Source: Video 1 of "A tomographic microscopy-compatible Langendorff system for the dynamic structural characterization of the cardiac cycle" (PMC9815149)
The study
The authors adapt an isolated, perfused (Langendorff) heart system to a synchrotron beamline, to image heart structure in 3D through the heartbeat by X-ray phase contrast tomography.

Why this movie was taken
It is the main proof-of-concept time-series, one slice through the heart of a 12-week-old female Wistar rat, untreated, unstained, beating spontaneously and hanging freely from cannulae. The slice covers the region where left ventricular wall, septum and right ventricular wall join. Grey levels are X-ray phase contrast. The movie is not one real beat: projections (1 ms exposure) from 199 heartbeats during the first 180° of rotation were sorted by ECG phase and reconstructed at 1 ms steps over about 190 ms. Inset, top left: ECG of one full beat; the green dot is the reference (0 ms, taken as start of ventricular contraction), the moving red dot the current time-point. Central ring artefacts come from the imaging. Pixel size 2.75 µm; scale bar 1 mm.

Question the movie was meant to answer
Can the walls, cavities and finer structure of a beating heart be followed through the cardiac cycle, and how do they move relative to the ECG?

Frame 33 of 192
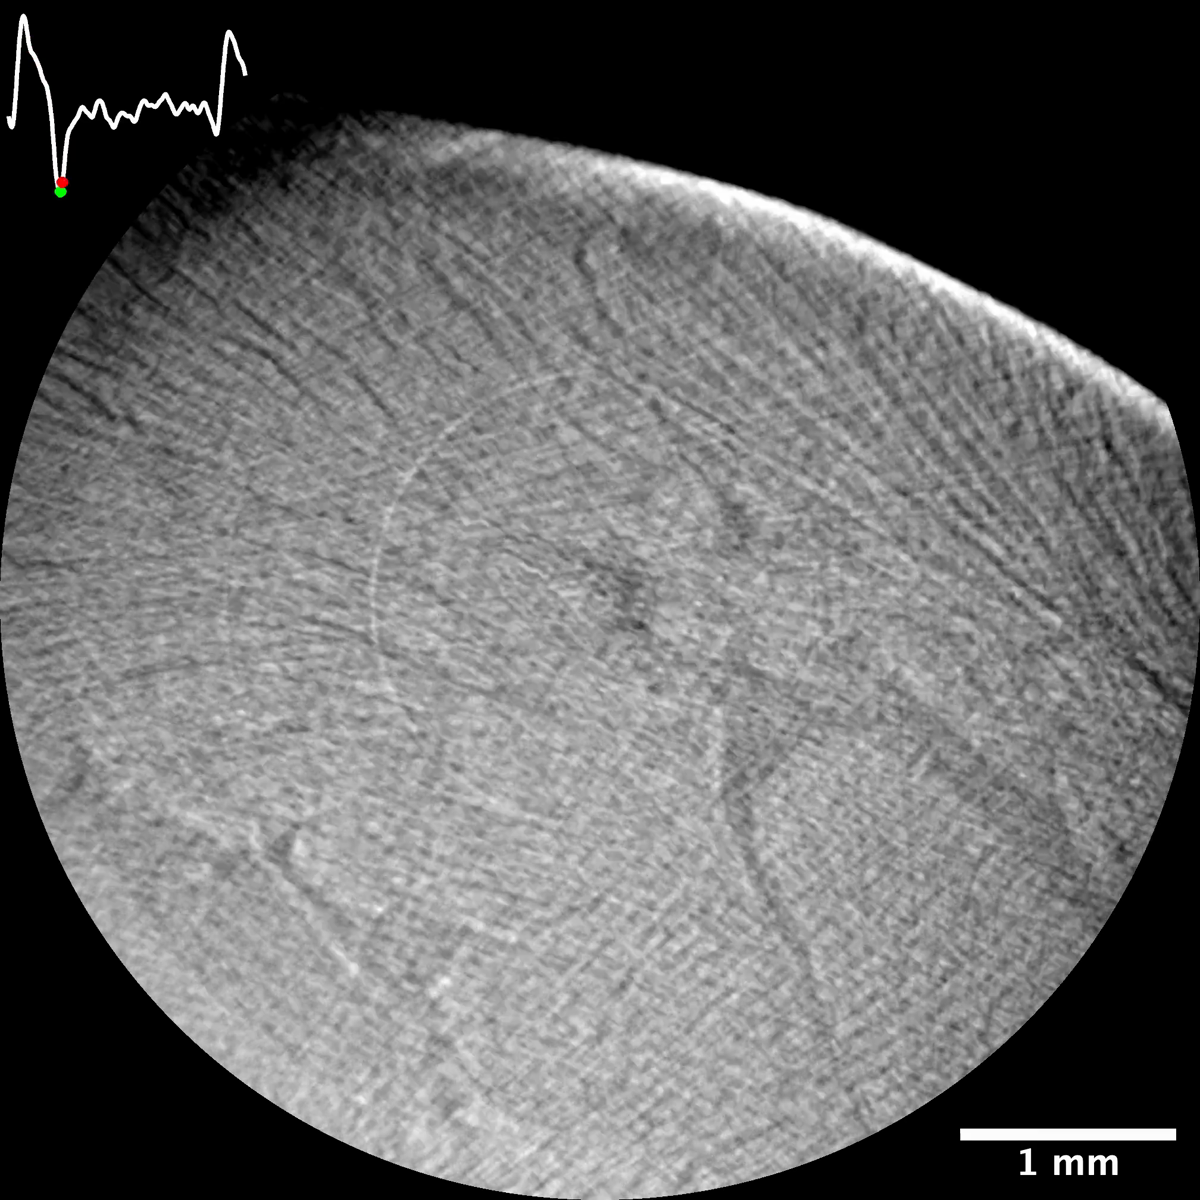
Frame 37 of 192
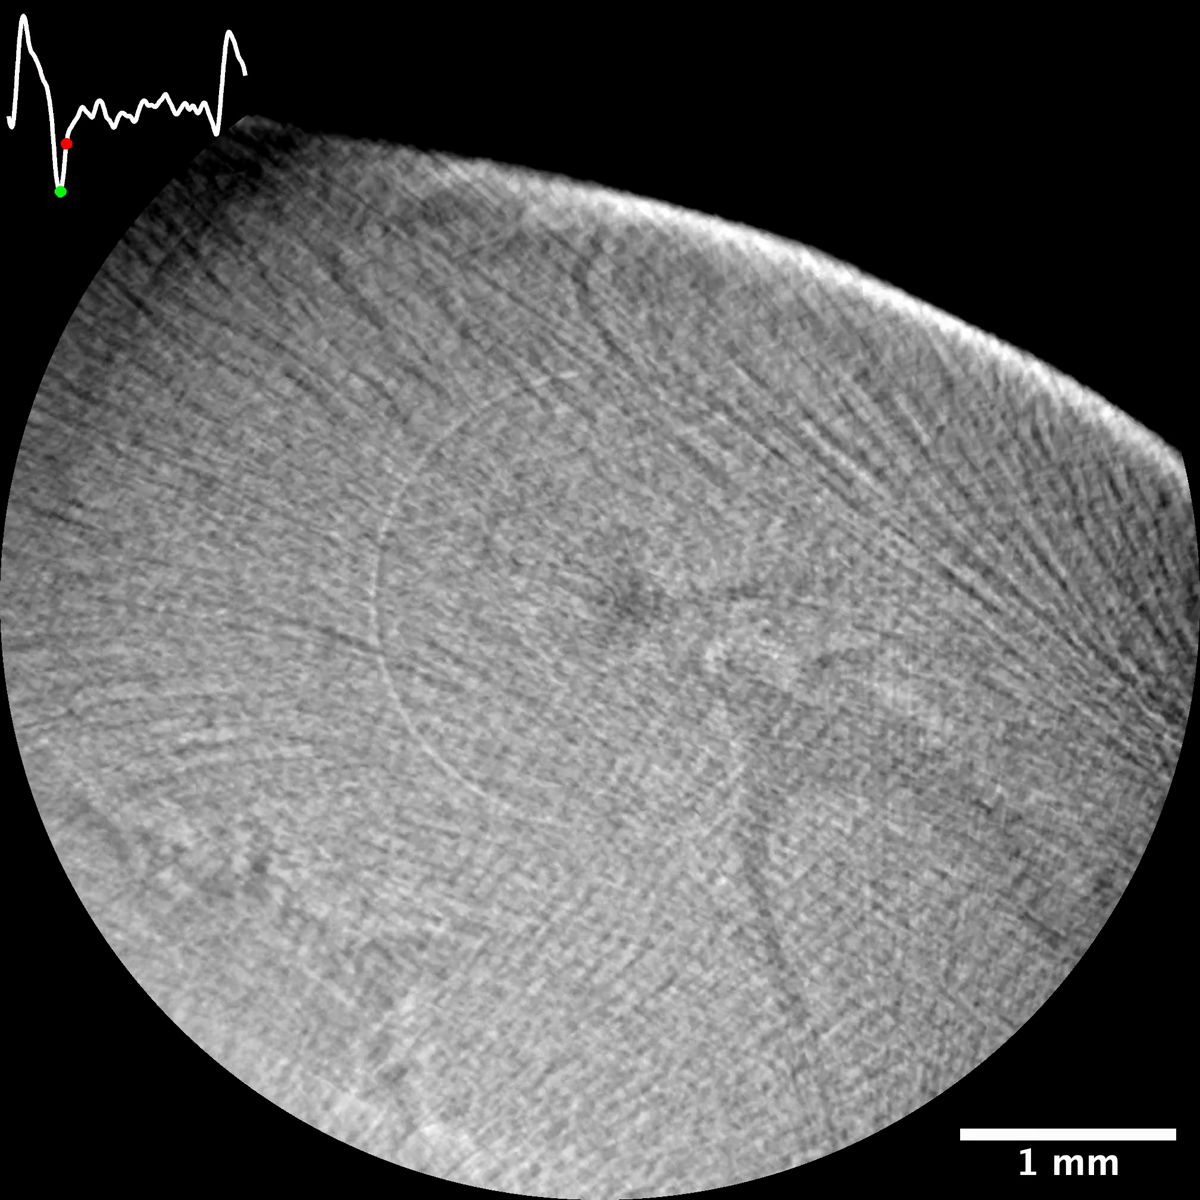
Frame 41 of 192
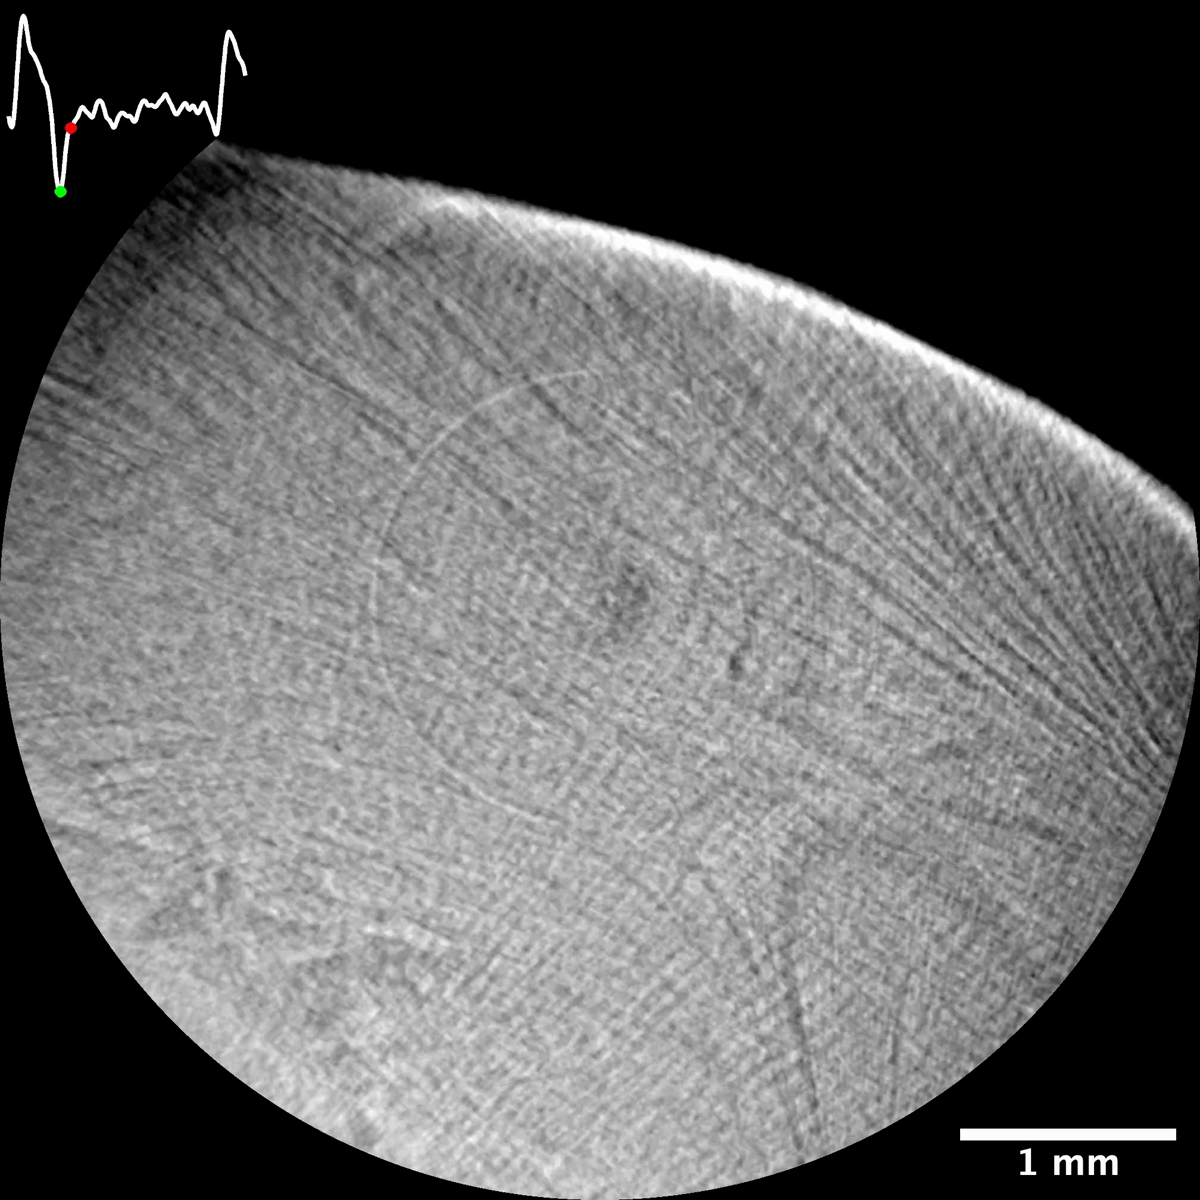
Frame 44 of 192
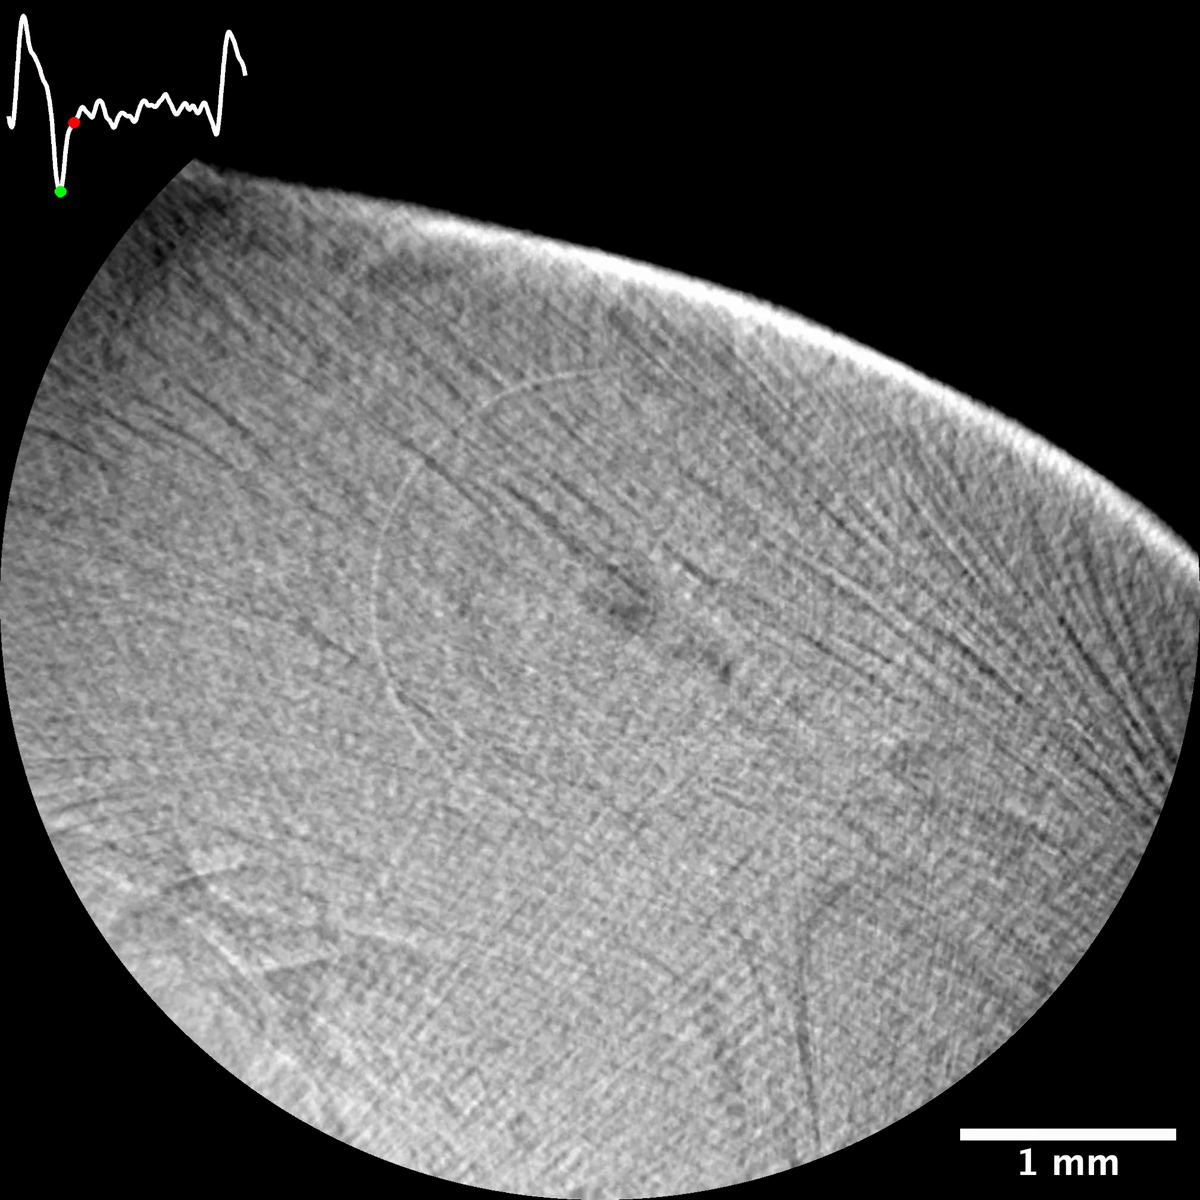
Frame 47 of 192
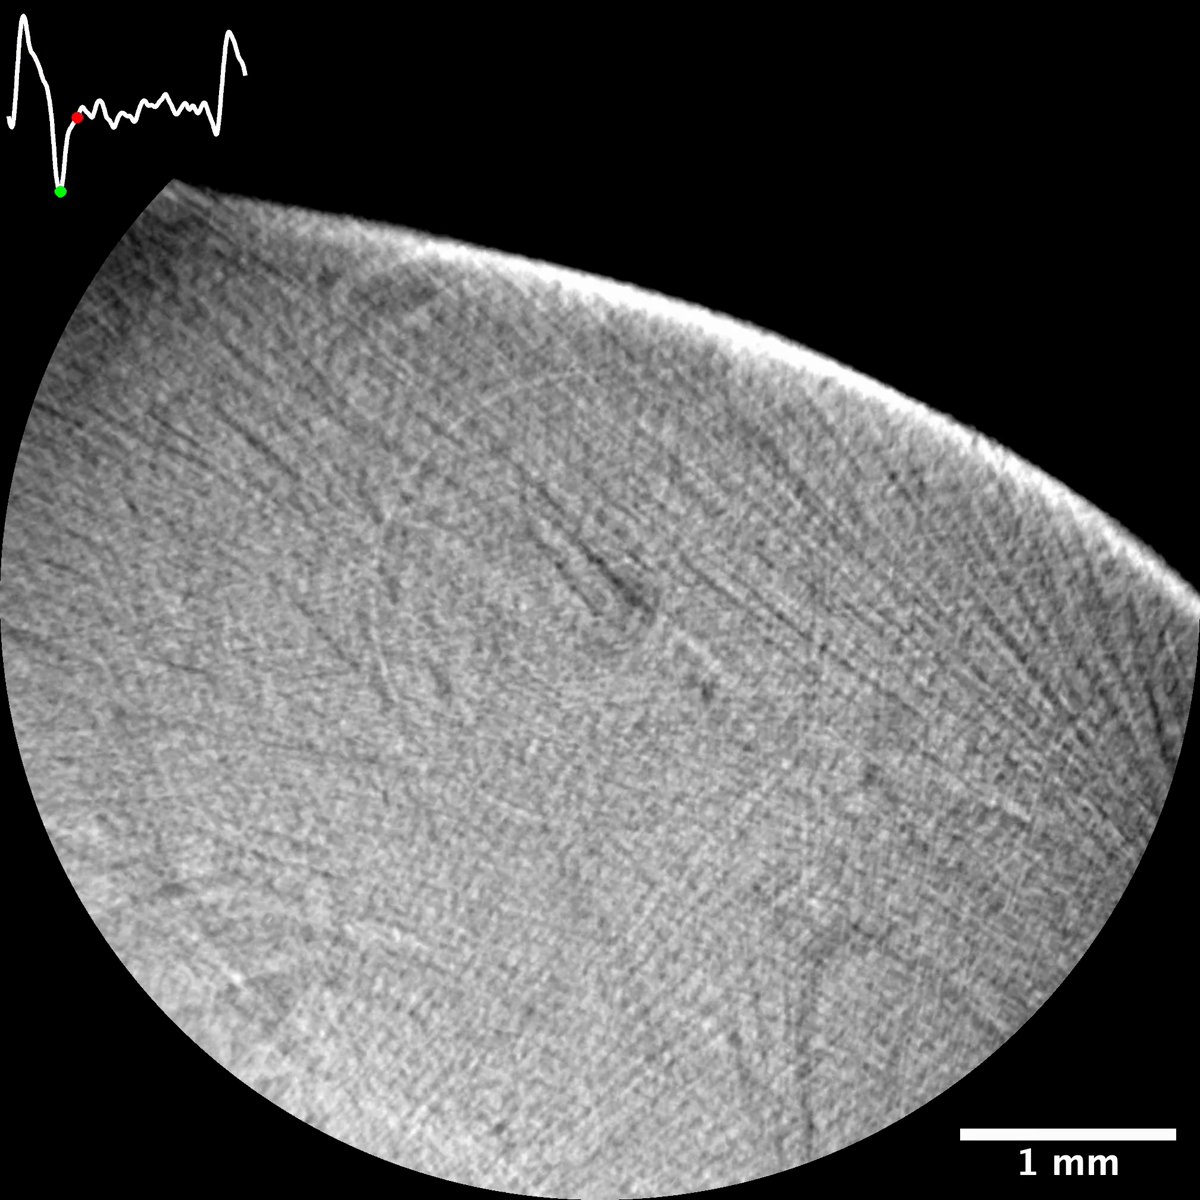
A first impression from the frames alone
The segment does not retrace its path: interior tissue sits elsewhere in relaxation at the same epicardial position. Frames: the right ventricular epicardium is at nearly the same place in frames 41 and 147. By eye, the septal cleft lies roughly 0.4-0.5 mm closer to the left ventricle in frame 147, where it is sharp rather than faint, and the left epicardium is still about 0.1 mm further in. The motion is therefore a loop, not one stroke run backwards. Established: twist and untwist are not time-mirrored with radial motion in intact hearts. Inference: the loop may combine delayed untwisting, axial sliding and whole-heart swing. Its area would be a compact measure of active versus passive phases that the notes did not extract.

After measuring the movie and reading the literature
Heart wall returns by a different path
In one beating rat heart imaged by X-rays, the wall does not retrace its contraction path as it relaxes; for part of the beat it sits about half a millimetre further along the heart's long axis on the way back, but whether this is muscle behaviour or the hanging heart swinging was not separated.

The test that would settle the cause, registering the full 3D volumes and removing whole-heart motion, could not be run; only slices are available. All that follows is one heart and one averaged beat.

A beating wall need not run its contraction backwards when it relaxes. The first reader saw that when the right-hand epicardium returns to its early-contraction place, the cleft and left epicardium are elsewhere. The pixels agree. Between frames 41 and 147 the right edge differs by 0.05 mm and the left edge is 0.13 mm further in. In both kymograph rows read, the cleft lies nearer the left ventricle, by 0.49 and 0.33 mm. Its sharper look in relaxation is at least partly slower motion: the surface moves five times faster at frame 41.

Video 2, cut along the long axis, adds what the single slice hides. From frame 50 to 147 tissue ends about 0.6 mm further along the axis at almost the same horizontal position, in 30 of 30 overlapping patches and at two tracking intervals. Figure 4, another reslice, looks the same by eye. Because the epicardium is slanted, such sliding changes where a fixed slice cuts the heart. Shortening of the long axis and swinging on the cannulae, which the authors report and could not suppress, would both produce it.

Several results limit this reading. The axial gap is clear at only 3 of 10 matched horizontal positions and slightly reversed, at error level, in the 4 deepest: the path is a figure of eight. For the reader's own frame pair the axial change is 0.13-0.24 mm, close to error, so it does not clearly explain the cleft shift. Texture tracking in Video 1 for that pair disagreed by 0.36 mm rms between intervals. It therefore neither confirms a tissue-level loop nor excludes one, and the 0.11 mm left after a rigid fit carries little weight.

So the different return path is seen; its cause is untested. Swing, shortening and slice geometry are the most likely main causes, and delayed untwisting or local shear remains possible. The loop's area cannot yet be used as a measure of active against passive muscle.

The paper reports quick contraction, slow return and swinging, but plots no path. The idea is known: rat epicardial markers trace a hysteresis-like loop, and loop area from human torsion has been proposed as a diastolic index. What remains new is the setting, inside the wall at tomographic resolution.

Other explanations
1. Tissue-level hysteresis (delayed untwisting, shear at the insertion). For: the left epicardium and cleft differ when the right epicardium matches, so the section changes shape; axial sliding is small at that pair. Against: residual after a rigid fit is 0.11 mm, below the 0.17-0.19 mm closure error; the texture tracking behind it is not reproducible between intervals, so that small residual does not exclude it either; cumulative axial strain does not close (-0.10 at frame 192). About 0.25 as main cause.

2. Pure in-plane rigid motion. For: the tracked flow 41 to 147 is nearly a shift with 0.4 degree rotation. Against: the right edge stays while the left edge and cleft move; axial motion is present. About 0.05.

3. Gating, blur or reconstruction artefact. For: tracking is poor at frames 33-50 (residual 0.88 px/frame), with a step near 32-33; 199 projections only. Against: paths are smooth over tens of frames; the axial offset from frame 50 survives a change of tracking interval. About 0.1.

4. Self-similar fibre texture misleading the tracker: likely for part of the Video 1 flow, but not for the epicardial edges or the cleft kymograph.

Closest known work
Nearest: PMC5387404 (passages opened). Video markers on the epicardium of rat hearts in situ follow a well-conserved contraction-relaxation trajectory, "a kind of hysteresis loop", attributed there to viscoelasticity. Same: outward and return paths differ. Differs: surface only. Left as new: the same kind of behaviour seen inside the wall and along the axis, in one isolated heart.

PMC4177166 (passages opened): area of the human torsion-volume loop ("torsion hysteresis area") as a diastolic measure; so the loop-area idea is already in print, for twist rather than position.

PMC6224482 (search abstract only): tracking of contracting hearts for motion compensation. PMC10366046 (search abstract only): sheetlet sliding, no position loop. PMC9815149 (source, opened): the only beating-heart X-ray tomography of this kind that one search returned.

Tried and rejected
Landmark templates: drifted and failed for the bundle at frames 41-60. Fan recurrence matrix: the best far-frame match, mostly 0.54-0.67, is little above a 0.41-0.56 background; inconclusive. First dense-flow run timed out, repeated coarser. Cumulative strain loop: does not close. Video 1 texture displacement for the reader's pair: failed the two-interval check, so an earlier statement that texture and cleft move in opposite directions is withdrawn; horizontal texture motion was +0.17 or 0.00 mm depending on interval.

